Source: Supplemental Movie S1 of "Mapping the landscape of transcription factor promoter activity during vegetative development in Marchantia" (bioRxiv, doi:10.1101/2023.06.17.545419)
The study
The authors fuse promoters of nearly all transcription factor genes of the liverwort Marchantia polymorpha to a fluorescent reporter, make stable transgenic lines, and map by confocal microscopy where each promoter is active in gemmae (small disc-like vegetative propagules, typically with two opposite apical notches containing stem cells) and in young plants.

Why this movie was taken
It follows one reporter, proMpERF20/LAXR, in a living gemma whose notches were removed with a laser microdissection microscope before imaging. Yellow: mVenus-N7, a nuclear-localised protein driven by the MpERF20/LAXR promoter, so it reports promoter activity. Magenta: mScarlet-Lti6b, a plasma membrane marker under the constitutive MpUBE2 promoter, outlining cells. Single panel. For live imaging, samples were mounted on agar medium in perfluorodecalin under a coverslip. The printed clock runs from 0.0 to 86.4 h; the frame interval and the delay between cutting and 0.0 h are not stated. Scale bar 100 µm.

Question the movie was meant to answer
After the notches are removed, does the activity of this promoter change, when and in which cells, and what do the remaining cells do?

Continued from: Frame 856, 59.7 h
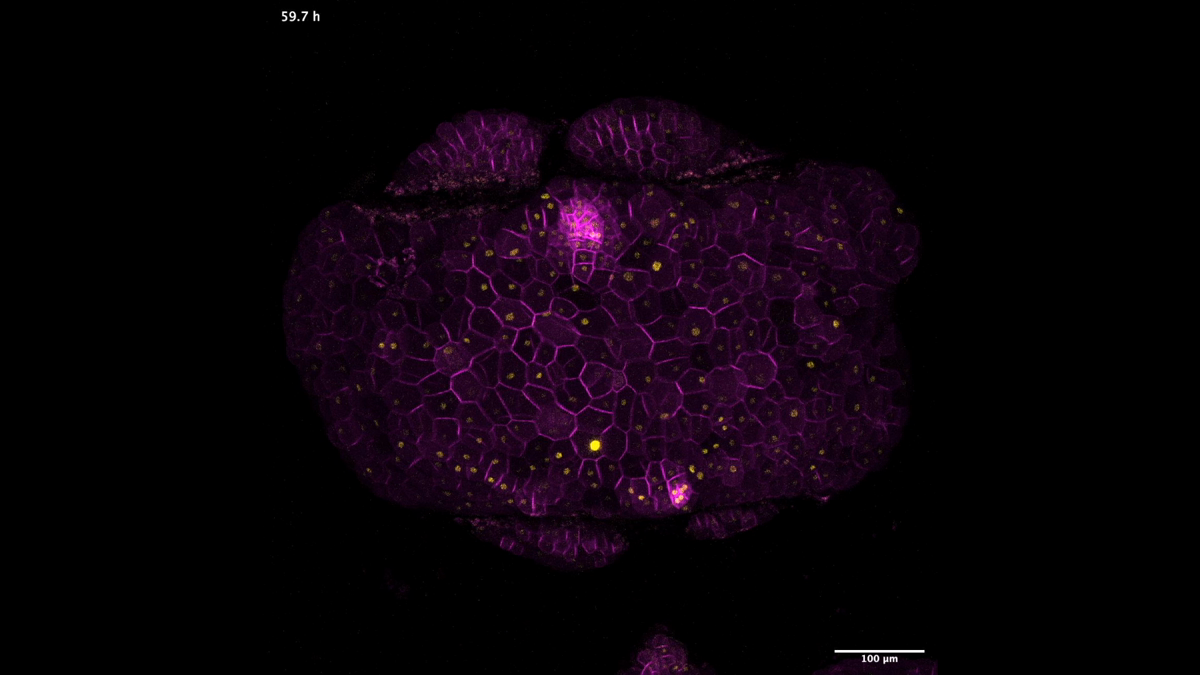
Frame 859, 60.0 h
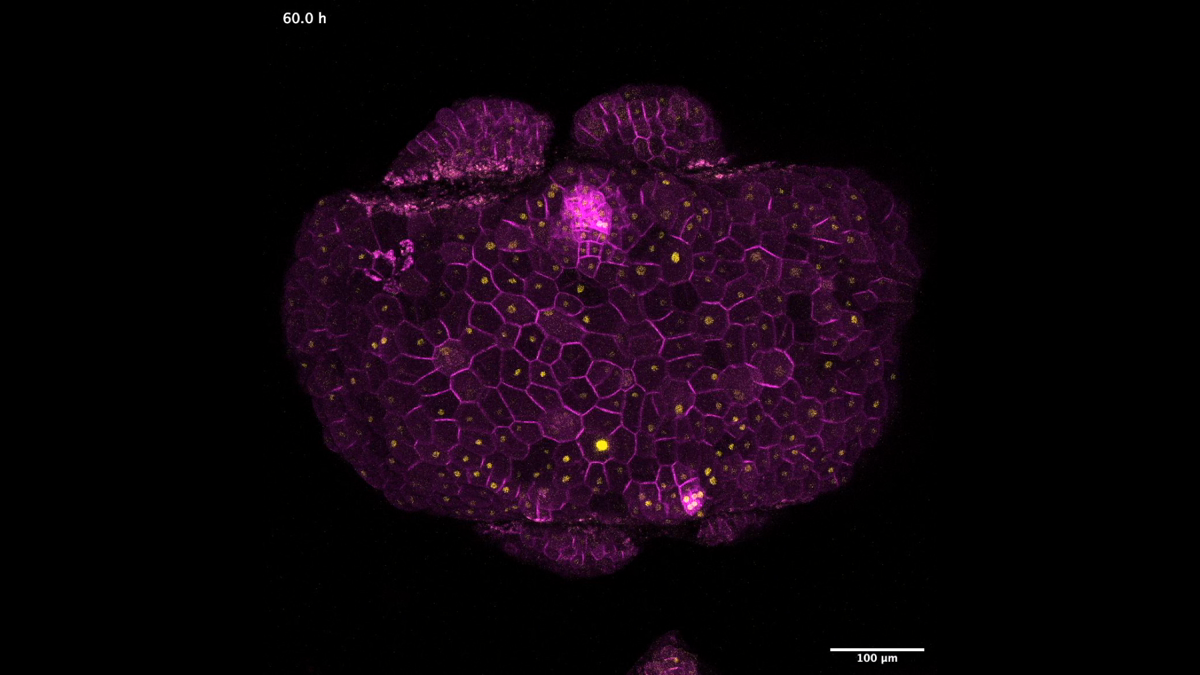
The regenerating tissue does little in these 0.3 h. The scale bar is about 5% longer and both the labels and the background brighten in one step, so imaging was evidently reset. After scaling, the distances between the upper knot, the lower cluster and the mid-disc cells are essentially unchanged, so the apparent enlargement is not growth. The flanks probably just curve out of focus.

The brighter view shows the upper knot still carrying many small, weak mVenus-labelled nuclei, plus a bright pair on its inner side. Its cells have therefore not uniformly silenced the promoter, and some nuclei that had faded from view had only fallen below display. Intensities before and after this step cannot be compared directly. In the file behind the knot, an Lti6b-marked wall now separates two cells where one was resolved before, either a recent lengthwise division or a wall previously out of focus.

The lower cluster keeps its compact, bright nuclei, and the brightest large cell remains undivided. Two active centres within largely quiescent tissue still describes the system, with no recognisable notch.

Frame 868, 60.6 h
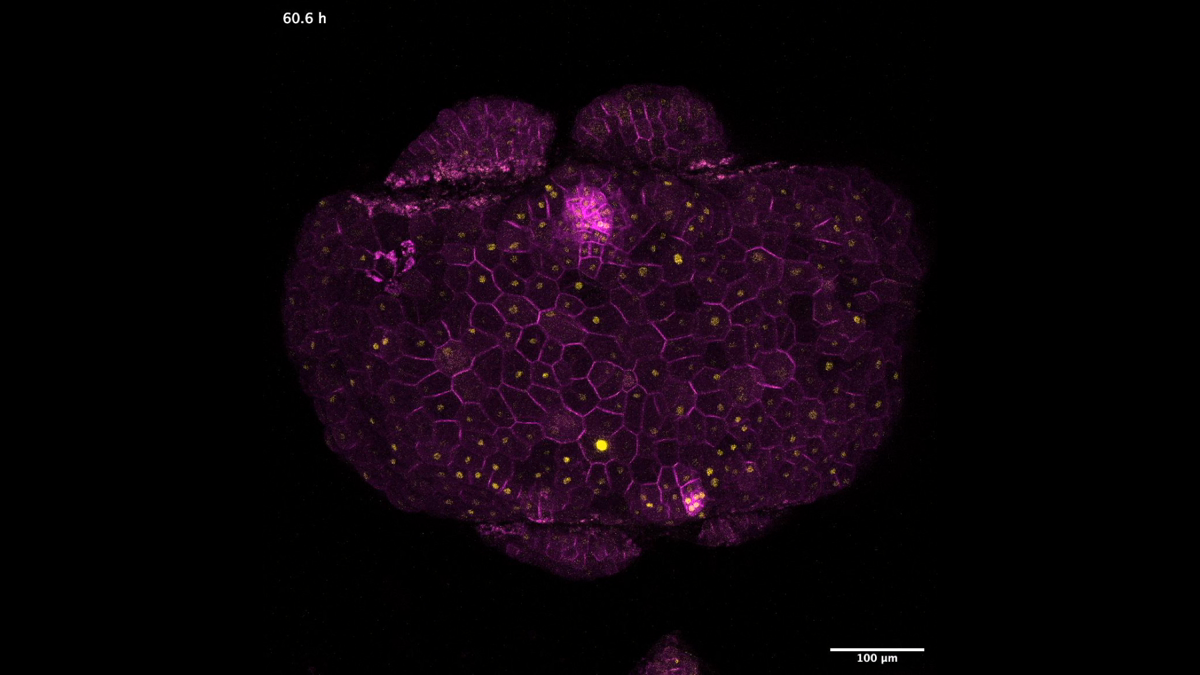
The two regenerating centres make no visible new advance in these 0.6 h. Earlier in this movie a cell took about an hour from nuclear breakdown to a visible new wall, so this interval could hold only part of one division, and none is evident. The upper knot's dense glow of Lti6b now resolves into separate walls around many tiny cells, most with a weak mVenus-labelled nucleus. Because the knot's size and the cells around it are unchanged, this is better optical separation rather than a burst of division. It supports the promoter having been active across this lineage, though inherited reporter may contribute. The lengthwise wall in the file behind the knot persists, so it is a genuine partition, whenever it formed.

The quiescent cells are not inert: one mid-disc nucleus shifts about 10 µm while its cell outline stays fixed. Such movement is probably cytoskeleton-driven within the thin cytoplasm around a large vacuole, and no division follows it here. The lower cluster stays compact and strongly labelled, and the brightest large cell remains undivided.

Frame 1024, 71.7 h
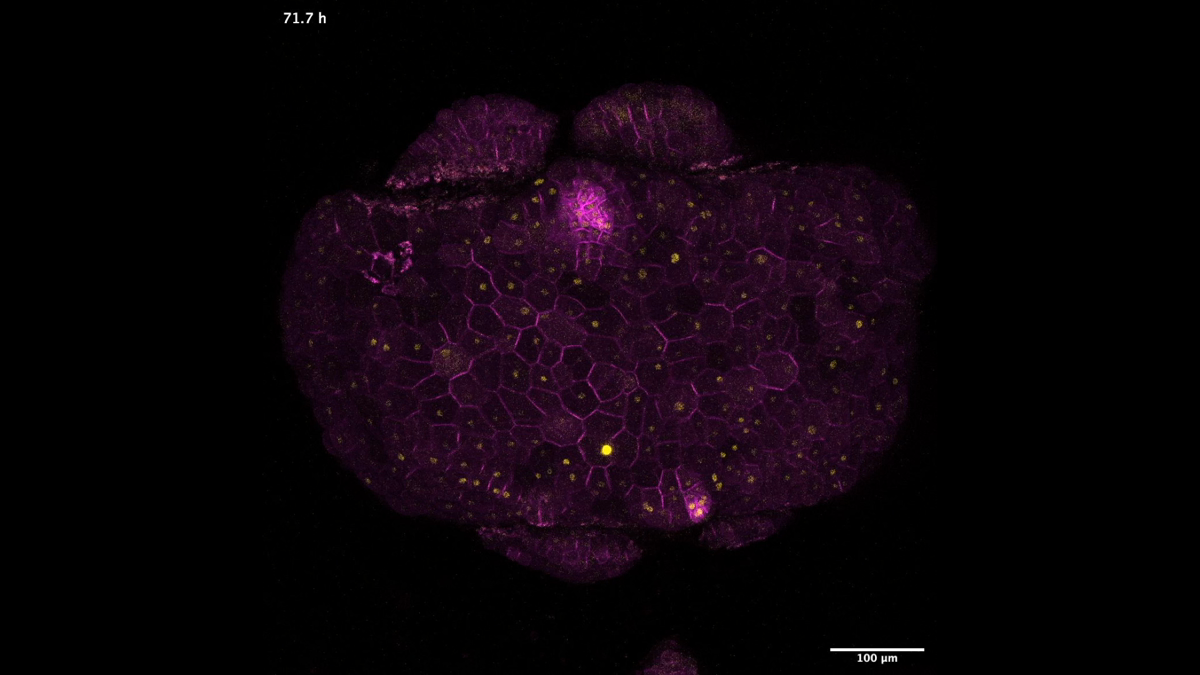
The two regenerating centres keep pushing outward, more slowly than before, while the tissue between them stays quiescent. Measured from the mid-disc cells, the upper knot and the lower cluster each move about 3% (5-6 µm) further toward their own cuts. The large cells between keep their shapes and neighbours, change spacing by less than 1% and show no new walls. The piece widens by about 2%, so growth remains slow.

In the upper knot, the Lti6b-marked walls become more irregular and its nuclei weaker, suggesting continued rearrangement, although separate divisions cannot be followed. Lengthwise walls still mark the file behind it, as expected if it leaves daughters behind. The lower cluster becomes rounder and slightly broader and keeps several labelled nuclei, now less intense.

Across undivided cells, mVenus fades gradually, by about 30% in typical mid-disc nuclei, and many weak nuclei drop out, consistent with declining promoter output as new centres perhaps restore auxin. Membranes dim too, so bleaching or defocus contributes. The brightest cell fades by only about 15%, though its core is clipped at the display maximum, and it does not divide. Neither centre shows a recognisable notch.

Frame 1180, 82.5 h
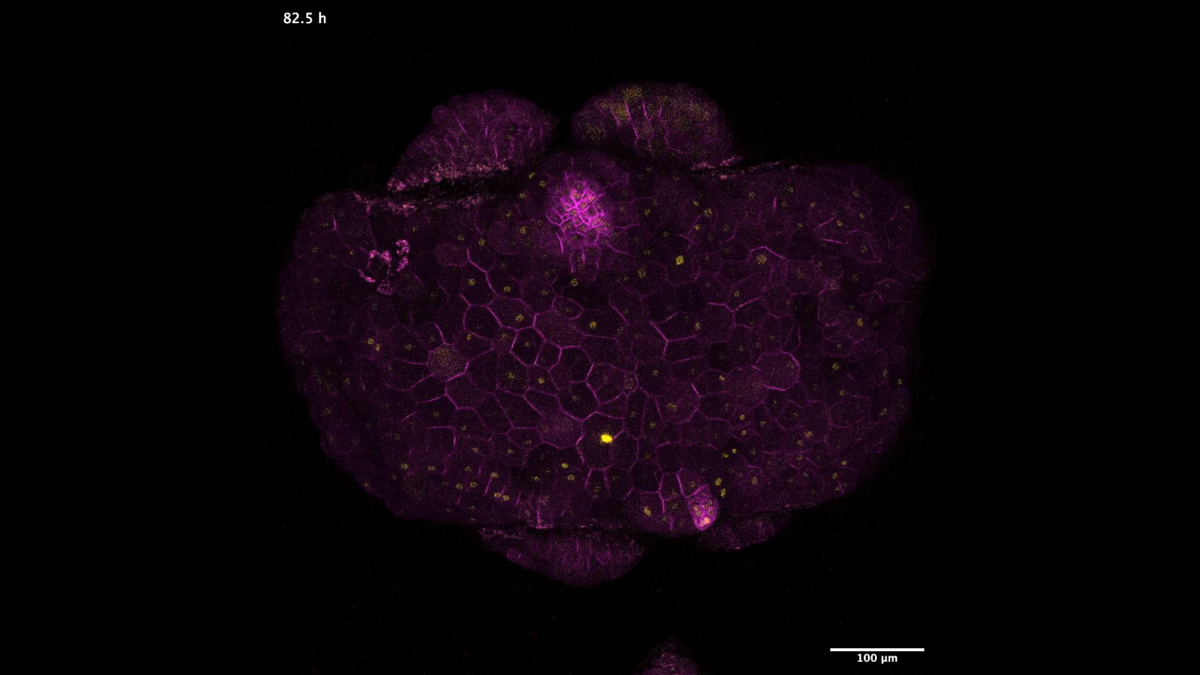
Both regenerating centres are now enlarging as small growth zones. The bright Lti6b patch of the upper knot grows by about 15% in area, and from about 75-77 h clear polygonal cells surround its inner side. They are probably daughters that expand as they leave the core, though doming tissue could also bring new layers into focus. The tissue beyond the core bulges about 8 µm further between the marginal pieces, while the core itself barely moves. The lower cluster grows by about 20% in area and advances 9 µm into its cut. The mid-disc cells keep their neighbours and show no new walls.

In the lower cluster, mVenus falls from several distinct nuclei to one bright spot with a few weak nuclei in haze; in the upper knot, few nuclei still stand out. Dilution by division, depth or bleaching could explain this. Lower promoter output is also possible, but less expected in a new stem-cell zone, where this promoter is reported to be active. Undivided cells continue to fade.

In the upper strip's part on the stalk-scar side, a haze in the mVenus channel fills cells rather than nuclei and rises steadily, so it is probably stress autofluorescence rather than promoter activity.

The brightest cell stays undivided; its nucleus drifts about 13 µm and flattens from about 79 h, probably through cytoskeletal pulling or vacuole pressure. No notch is recognisable yet.

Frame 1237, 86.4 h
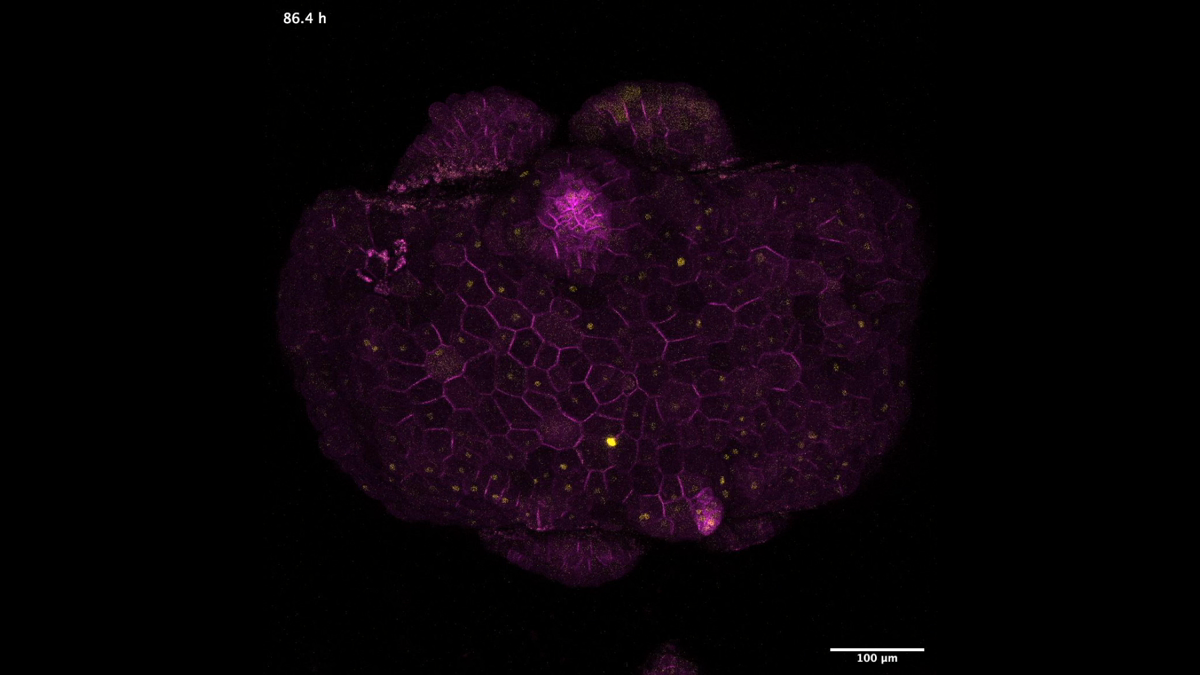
The regenerating tissue ends the movie still growing slowly from its two centres, without a recognisable notch. The lower cluster enlarges slightly and bulges about 5 µm further into its cut, while its last bright mVenus-labelled nucleus weakens toward the others, which are hard to separate. The upper knot makes no clear further advance and its nuclei barely stand out from haze. Its changing Lti6b-marked walls may reflect rearrangement or doming through the focal plane, so new divisions cannot be counted. The piece does not widen measurably, and the mid-disc cells keep their neighbours and add no visible walls.

The brightest cell's nucleus moves another 6-8 µm and becomes rounder again, so the earlier flattening was reversible and not a prelude to division.

Overall, promoter activation becomes visible within hours and across most of the central piece, before the first division at about 14 h. Proliferation then narrows to two centres. The reporter does not simply narrow with it: it fades in undivided cells, as expected if new centres restore auxin, but finally also in both centres. Auxin is unmeasured, and dilution, depth and bleaching limit what this fading says. Strong induction accompanies reprogramming but does not guarantee division.

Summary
A gemma normally grows from two notches. In other work they make auxin that blocks new meristems elsewhere, and removing them lowers auxin until new meristems form (PMC13320805). At 0-1.2 h the central piece shows no clear mVenus-labelled nuclei. Tentative ones appear at 2.7 h, dozens by 6 h, and most cells are labelled by 13.5 h, most strongly in groups a few rows inside each cut.

Division follows activation: the first nucleus divides at 13.8-14.1 h with a wall by 14.7 h, facing the upper cut, and cells inside the lower cut follow from 15.3 h. Proliferation then narrows to one dense centre facing the upper cut (from about 26-31 h) and one inside the lower cut (from about 37-44 h). Reporter in undivided cells declines from about 31-40 h; typical mid-disc nuclei lose about two thirds of their signal between 21.9 and 59.7 h. Both centres bulge into their cuts, while large mid-disc cells mostly stay undivided. The piece widens about 12% by 40.5 h, with little reliable widening later. By 86.4 h neither centre has formed a recognisable notch. In other notchless gemmae, notches took about 5 days (PMC13320805), so this is not a failure.

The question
The movie answers clearly that promoter activity changes, when, and where: undetectable at 0.0 h, widespread by 9.3-13.5 h, strongest near the cuts, and declining across undivided cells by 40.5-86.4 h. The remaining cells largely keep their shapes and neighbours, except for groups near the cuts that divide (14-22 h) and resolve into two centres (40.5 and 60.6 h). The movie's caption treats these as a re-established stem-cell zone, where the study finds this promoter active. The lower cluster keeps bright nuclei to about 72 h, but both centres dim by the end, through dilution, depth, bleaching or lower output.

It answers only partly why. Auxin is not measured, no uncut control is shown, and cutting both wounds the tissue and removes the notches. The delay after cutting is unknown, brightness and scale jump at 60.0 h, bleaching and focus weaken the late decline, and functional stem cells are not shown.

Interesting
1. The brightest cell, near the lower cut, never divides through 86.4 h, while its nucleus moves late on. It fades more slowly than its neighbours: to about 60% of its signal from 21.9 to 59.7 h, against about 30% for typical mid-disc nuclei, with clipping hiding some loss. It may be a rhizoid precursor, a cell type with a large nucleus (PMC10952768), blocked from cycling. The lack of division is firm, the identity a guess. Test with cell-type and cell-cycle reporters.

2. Many cells divide early, but one dense centre persists per cut. Neighbouring groups inside the lower cut stay coarsely partitioned, suggesting competition. Other notchless gemmae also go from widespread division to local patches, and more mature patches are proposed to repress others by auxin (PMC13320805). The pattern is clear in this one gemma, the mechanism uncertain. Test by ablating an established centre, or applying auxin locally, with an auxin reporter.

3. Both centres lie inward of gaps in the severed strips, probably near the old notch-to-notch axis, while the strips themselves respond weakly and form no dense centre. Retained positional information or local damage could guide this. However, across many notchless gemmae the sites of regeneration were not predictable, except that the stalk scar never regenerated (PMC13320805), so chance is a strong alternative. Confidence is low. Test by cutting many gemmae at different angles and varying fragment size.

